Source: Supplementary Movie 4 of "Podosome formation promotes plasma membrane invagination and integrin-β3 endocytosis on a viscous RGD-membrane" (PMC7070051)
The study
The authors let fibroblasts adhere to a glass-supported fluid lipid bilayer carrying the integrin ligand RGD ("RGD-membrane"). On it the cells form podosome-like adhesions, which are micron-sized and have an F-actin core and an adhesion ring. The authors study how integrin-β3 is handled at these sites.

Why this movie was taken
To follow a membrane-binding protein and the plasma membrane together with actin in a living mouse embryonic fibroblast (MEF). Four greyscale panels show the same cell, left to right: BIN1-mCherry (a curvature-sensing N-BAR domain protein); plasma membrane marker PM-GFP (labelled wide-field); F-actin (BFP2-UtrCH); and RGD ligand on the bilayer, seen through fluorescent neutravidin (dye not stated for this movie). The imaging mode of the other panels is not stated. The white box and arrow mark example sites picked by the authors. No drug or knockdown is mentioned. Frames are 10 s apart; the printed clock runs from 0 to 600 s. Scale bar 5 µm.

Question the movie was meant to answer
How do BIN1 and plasma membrane signals behave, in space and time, relative to F-actin at podosome sites?

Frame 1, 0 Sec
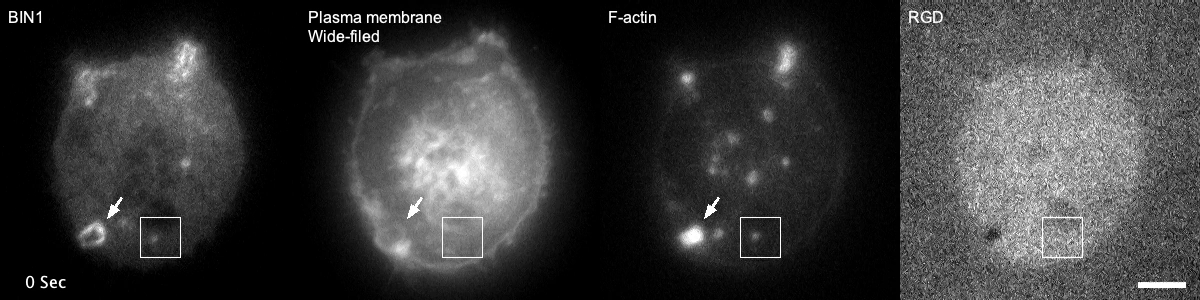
This fibroblast is gripping a surface that cannot resist sideways pull: its integrins bind RGD, but the ligand slides in the fluid bilayer. In other work, fibroblasts on such membranes assemble podosome-like adhesions, in which adhesion proteins surround a protruding actin core that pushes RGD aside without rupturing the bilayer (PMC6800454). BIN1's N-BAR domain binds and can bend membrane into tubules, so its arrival could report local membrane remodelling. The movie tests whether BIN1 and plasma membrane gather at actin cores, and in what order.

The cell is already attached and rounded, about 20 µm across, and RGD is enriched beneath it, as expected if integrins have captured mobile ligand. Its actin sites differ in state. At the arrowed site near the cell edge, BIN1 forms a ring roughly 2 µm wide around a large, dense core, plasma membrane signal is raised nearby, and RGD falls below even the cell-free bilayer. A pushing core probably displaced it, although uptake or bilayer damage would look similar. Two corners of the far margin also hold actin over lost RGD: one has a round core in a small BIN1 ring with a shallow gap, the other an elongated actin body in patchy BIN1 over a linear gap. The boxed site has only a small, weak actin spot with faint BIN1 and no RGD hole, while several central actin spots lack clear BIN1. Actin can therefore accumulate without strong BIN1, but one frame cannot establish their order.

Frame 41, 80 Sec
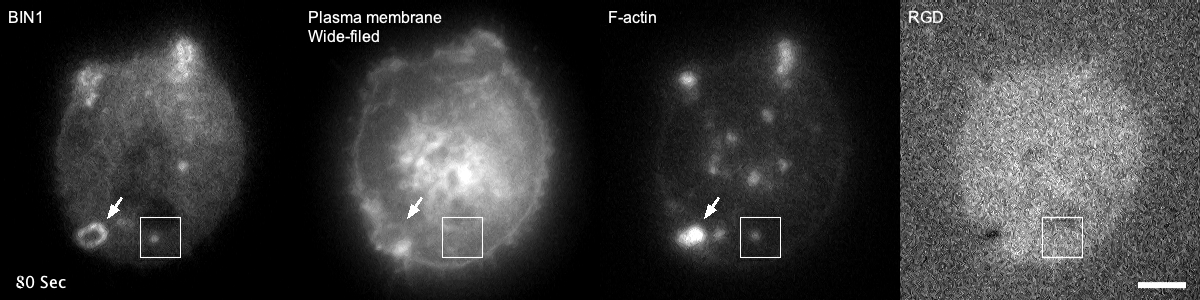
The large adhesion at the arrow holds together over these 80 seconds: dense core, BIN1 ring and RGD gap all persist and elongate slightly along the same axis, suggesting that core and surrounding membrane are mechanically coupled. Its BIN1 rim nevertheless dims by about a third while BIN1 elsewhere in the cell does not, so BIN1 can leave a rim without the core dispersing. The rim membrane may be flattening or its binding partners leaving; curvature is not resolved here.

The two corner adhesions move in opposite directions. Under the round core, the RGD gap deepens from about 10% to about 25% below its surroundings as actin brightens slightly. Under the elongated body, actin weakens and the linear gap starts to fill. Ligand loss thus appears to follow the local state of actin.

In the box, BIN1 becomes only marginally clearer over steady actin, with no RGD hole or distinct plasma membrane focus. The central actin spots largely persist, most still without matching BIN1, so lasting actin alone does not guarantee its accumulation.

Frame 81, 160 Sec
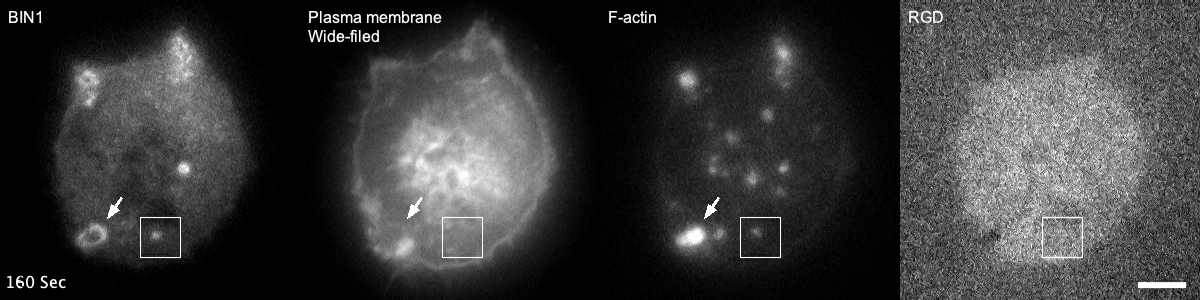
BIN1 is now building up on an actin site that was already there. Toward the cell centre, an actin spot with a weak BIN1 focus at 80 s gains about 70% more BIN1 by 160 s, while its actin rises by only about a third. So at this site BIN1 gain outpaces core growth, probably because a small seed core has started to deform the membrane, or because a lipid or scaffold partner has appeared. Plasma membrane cannot settle which, since its wide-field signal is bright across this whole region. Neighbouring actin spots stay BIN1-poor, so the switch is local to individual sites. The boxed site shows the same trend more weakly, gaining about a quarter more BIN1 over unchanged actin.

At the elongated corner, the linear RGD gap retracts to a small remnant beneath the outer end, where the actin is now concentrated. Mobile ligand can therefore return to a vacated patch, which argues against permanent bilayer damage there. At the round-core corner the gap stays deep while its BIN1 ring brightens.

At the arrow, the ring still surrounds dense actin and the RGD gap is only marginally shallower. Plasma membrane beside the core spreads into a longer patch along its flank, perhaps folded membrane.

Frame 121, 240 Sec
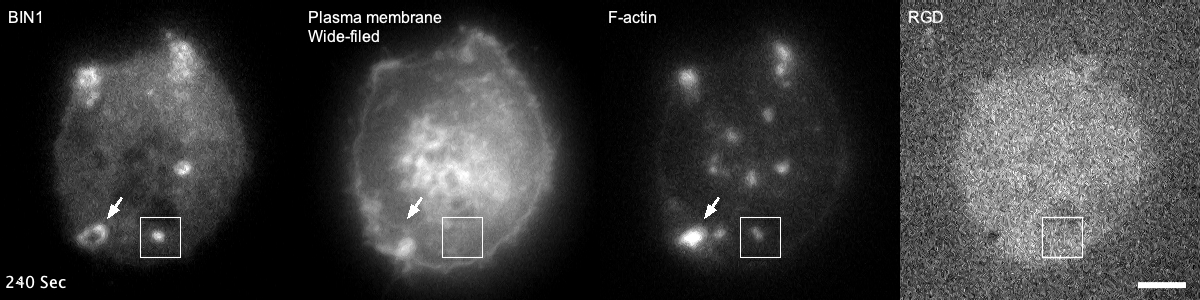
The boxed adhesion is now recruiting BIN1 in earnest. Its BIN1 focus more than doubles between 160 and 240 s, while the actin already present gains about 40%. It is the second site where BIN1 accumulation outruns core growth, favouring a maturation step on a small seed core, probably local membrane bending or a new lipid or protein partner. No distinct plasma membrane focus or clear RGD hole appears in the box, so BIN1 can accumulate without detectable bulk membrane build-up or ligand loss.

The focus that formed earlier nearer the cell centre becomes slightly hollow from about 200 s over a growing core, perhaps a small ring forming as BIN1 shifts to the rim, and RGD beneath it begins to dip. In the elongated corner a compact new actin core condenses from about 220 s, and RGD thins beneath it almost at once, before any clear BIN1 ring; a core pushing on the bilayer is the simplest explanation. At the round-core corner BIN1 is still rising, yet the RGD gap is already filling although actin stays strong, so BIN1 and ligand loss can separate.

At the arrow, ring, actin and RGD gap persist, and plasma membrane shows more clearly as a brighter margin around the darker core.

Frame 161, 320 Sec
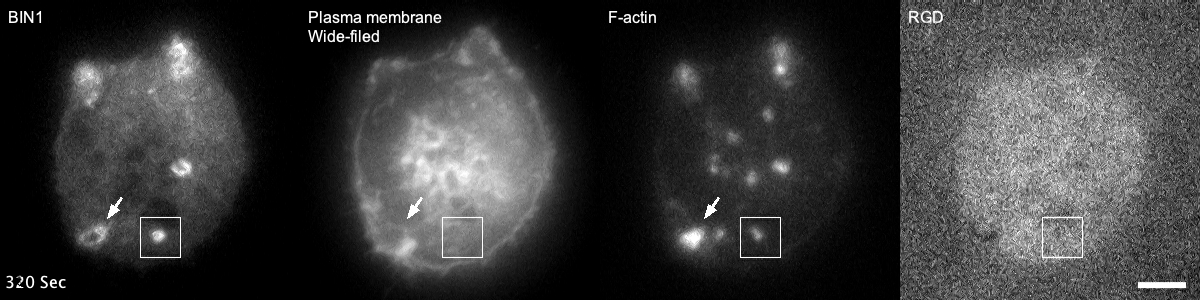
The site nearer the cell centre has now matured from a BIN1 focus into a ring, and it is losing RGD. The slight hollow at 240 s is a clear gap by about 260 s and the ring widens to roughly 1 µm by 320 s, while its actin core grows to about twice its 80 s signal. A small RGD hole settles beneath the core, and plasma membrane becomes darker over the core than in the bright arch beside it. The sequence here is actin spot, BIN1 focus, then core growth, BIN1 ring and ligand loss together. The growing core probably pushes the membrane into a deformation whose curved rim holds BIN1; BIN1 being excluded from dense actin would look similar. The membrane gap may be simple exclusion too, since BIN1-poor central cores also sit in such gaps.

The boxed site lags: BIN1 stays a compact focus over slowly growing actin, with at most a faint RGD dip and no plasma membrane focus. At the elongated corner, the new core brightens, BIN1 starts to encircle it and its RGD hole deepens. At the round-core corner, actin spreads and fades, BIN1 loses its hollow, and RGD has refilled by about 300 s, so that hole was reversible.

At the arrow, the BIN1 ring, membrane patch and RGD gap persist although the core contracts slightly.

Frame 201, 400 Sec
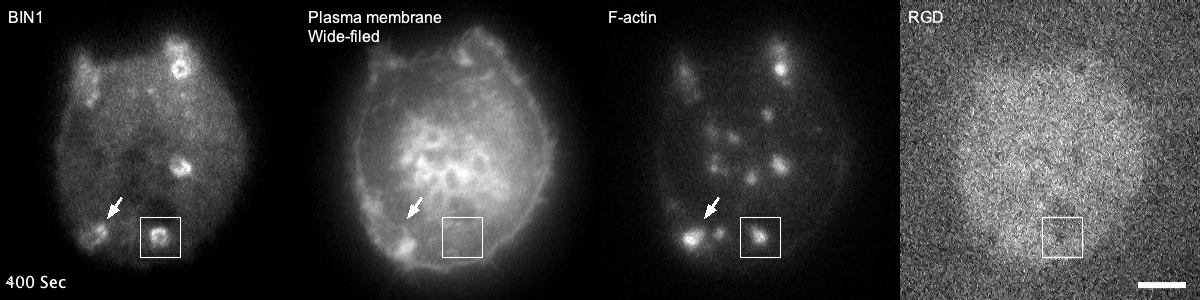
The boxed adhesion now makes the same transition as the site nearer the cell centre: its BIN1 focus opens from about 350 s into a ring roughly 1.2 µm from rim to rim by 400 s, while its actin core gains about two-thirds more signal. RGD beneath it falls over the same interval to about a quarter below its surroundings. Ring opening, core growth and ligand loss therefore overlap, after BIN1 had already accumulated. This fits a growing core pressing on both membranes and BIN1 settling on the curved rim, though exclusion by dense actin remains possible. Plasma membrane still shows no distinct focus. At the elongated corner, BIN1 closes into a ring about 1 µm across around the bright new core and the RGD hole deepens, so the pattern recurs.

Other sites are past their peak. Nearer the cell centre, the BIN1 ring becomes uneven, actin dims slightly and the RGD hole begins to fade, while plasma membrane still borders the core. The arrowed core contracts, its BIN1 ring shrinks, and its RGD gap becomes smaller and shallower without closing; the adjacent membrane patch persists. The round-core corner loses its ring and most of its actin with RGD fully restored. Assembly and disassembly proceed independently within one cell, and RGD follows the core in both directions.

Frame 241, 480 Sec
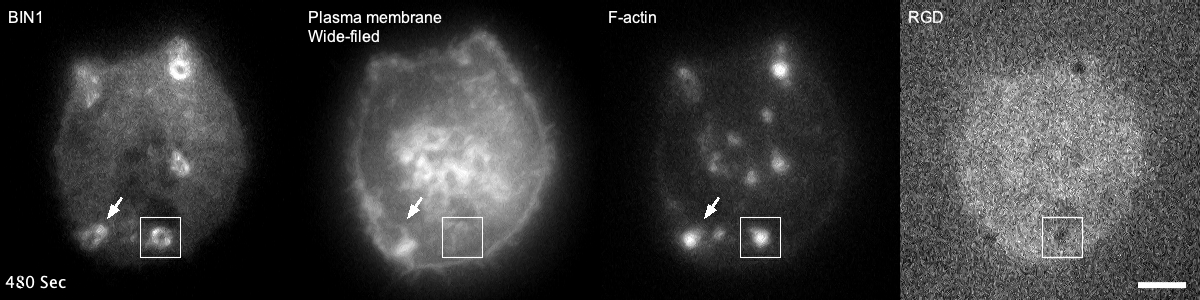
The boxed adhesion keeps strengthening, and its membrane is now visibly remodelled. Core actin grows denser, the BIN1 ring widens to about 1.5 µm, and RGD beneath sinks below the level of the cell-free bilayer, so more than the captured excess is gone. From roughly 440–480 s a faint plasma membrane streak appears along one flank of the core, on the side where the BIN1 rim is brightest, perhaps a fold or invagination seen from above. In the box the sequence is now actin spot, BIN1 focus, then core growth with ring opening and ligand loss, and lastly a detectable membrane streak; wide-field haze may hide earlier folds.

The elongated-corner adhesion also advances: its RGD hole deepens and its BIN1 ring widens around a bright core. A strengthening core probably pushes into the bilayer and displaces ligand, as proposed for fibroblast podosomes on similar bilayers (PMC6800454), although integrin-linked uptake could contribute.

Nearer the cell centre, the site that had opened a ring and small RGD hole now regresses: BIN1 becomes an irregular elongated patch, actin dims, and the hole fades toward noise. At the arrow, the compact core brightens again and the RGD gap deepens slightly beneath a partial BIN1 ring, so a weakened adhesion can partly recover.

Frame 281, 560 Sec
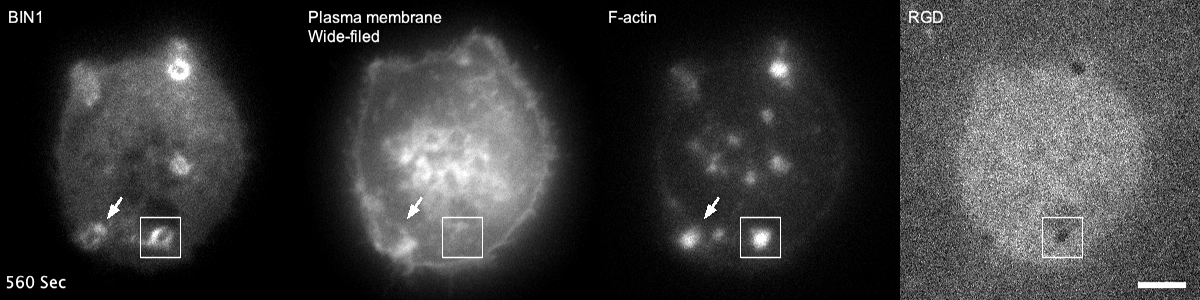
The boxed adhesion is approaching a plateau: its dense actin core still gains a little and the RGD hole beneath it deepens slightly, while its BIN1 ring becomes uneven, with a bright arc on one flank and a weaker one opposite by 560 s. The plasma membrane streak strengthens and runs along the brighter arc, so BIN1 and membrane gather on the same side of the core. This asymmetric rim is what a membrane fold pressed against the core would produce, although ring tilt or chance overlap with nearby membrane cannot be excluded. The elongated-corner adhesion keeps its core and hole, with a nearly complete BIN1 ring. Ligand loss therefore lasts as long as these cores do, as expected if a sustained core keeps displacing RGD.

Nearer the cell centre, BIN1 contracts into a compact, mottled patch with no clear ring over slowly fading actin, and RGD shows no clear hole; the plasma membrane border around the core remains. Membrane arrangement can thus outlast the BIN1 ring.

At the arrow, an uneven BIN1 rim still surrounds the core, actin dims again and the RGD gap becomes shallower, while the adjacent membrane patch is unchanged. BIN1 at the round-core corner is diffuse over weak actin, consistent with disassembly there.

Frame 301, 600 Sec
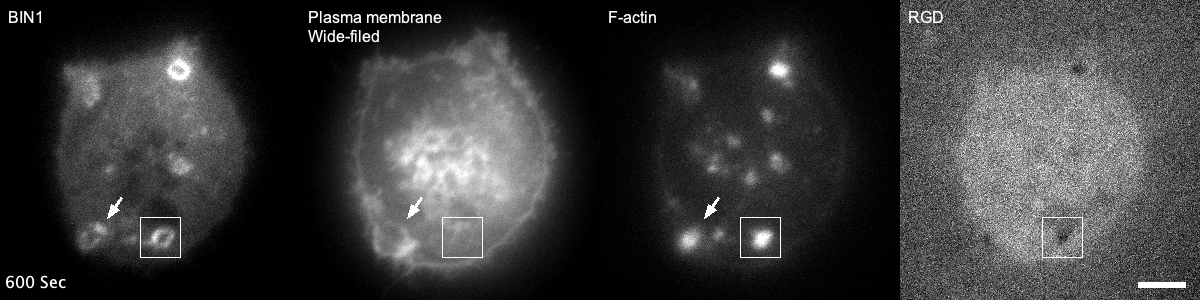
The boxed adhesion is holding its mature state, and its BIN1 rim is rearranging: the two arcs at 560 s join into a more continuous, still uneven ring by 600 s around an equally dense actin core. BIN1 probably redistributes or exchanges along a rim that the core maintains, though tilt could contribute. The plasma membrane streak still runs along the brighter flank. The RGD hole stays beneath the core, as it does at the elongated-corner adhesion with its near-complete ring, so ligand loss remains tied to the densest cores.

Nearer the cell centre, the BIN1 patch dims markedly over lasting but fading actin, so its BIN1 was not maintained. At the arrow, an uneven BIN1 ring, core and neighbouring membrane patch persist over a faint RGD gap.

Across the movie, two sites that began with weak actin spots gained BIN1 as a focus before most of their actin growth, then opened a ring and lost RGD as the core grew. When cores faded at the central site and the round-core corner, the RGD holes faded or filled. The boxed membrane streak became detectable only late, but wide-field haze could hide earlier, smaller folds.

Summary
This fibroblast grips RGD on a fluid bilayer through integrins and builds actin-cored adhesions that mature and regress independently. At 0 s the arrowed adhesion already has a BIN1 ring, a dense core and an RGD gap, while many central cores lack clear BIN1. A site nearer the cell centre builds a BIN1 focus by 160 s, then a ring with a small RGD hole by about 260–320 s; it regresses to a dim patch by 600 s. The boxed site follows later: BIN1 more than doubles from 160 to 240 s, the ring opens from about 350 s as the core enlarges, and RGD falls in parallel to a deep hole. A new core at one margin corner does the same from about 220 s. At the other corner actin and BIN1 disperse and the RGD hole refills by about 300 s. Probably a growing core deforms the membrane and BIN1 binds its curved rim, but curvature was not resolved.

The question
Partly answered. BIN1: small actin spots with faint BIN1 exist at the start, so first arrival is unknown. BIN1 then accumulates before most core growth (in the box, half its rise by about 220 s against about 370 s for actin) and opens from focus to ring as the core grows. BIN1 is not universal, since several central cores stay BIN1-poor. Plasma membrane: a patch lies beside the arrowed core throughout, membrane borders the central core from about 280 s, and a streak appears in the box from about 440–480 s along the brightest BIN1 arc. Membrane therefore gathers near cores and BIN1 as actin grows, but its detection is late and wide-field haze could hide earlier folds; invagination itself is not resolved. BIN1-poor cores also sit in membrane gaps, so a gap alone is not specific.

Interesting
1. RGD loss tracks core actin closely in the box and the new corner core, and reverses where cores disperse. This favours displacement by a pushing core, known from fibroblast podosomes on similar bilayers (PMC6800454), over lasting bilayer damage. Uptake may add to it: integrin-β3 clusters internalise RGD on such membranes (PMC4846324), and in a companion movie RGD falls at the adhesion plane while rising slightly 2 µm above. Imaging labelled lipid with RGD and its uptake would separate these.

2. BIN1 accumulates before most boxed core growth. It may promote actin assembly through partners, or sense early bending that actin signal misses. The order is seen at two sites; causality is open. The related N-BAR protein Bin2 also rings podosome cores and its loss reduces podosome density (PMC3527510). BIN1 depletion and acute Arp2/3 inhibition, with both signals quantified, could test direction.

3. Long-lived central cores remain BIN1-poor and keep their RGD, while others acquire rings and holes. Actin alone therefore seems insufficient; protrusive force, phosphoinositides or membrane shape may gate BIN1. I am confident in the difference but unsure of the gate. Lipid sensors, local height measurements and BIN1 lipid-binding mutants could test it.

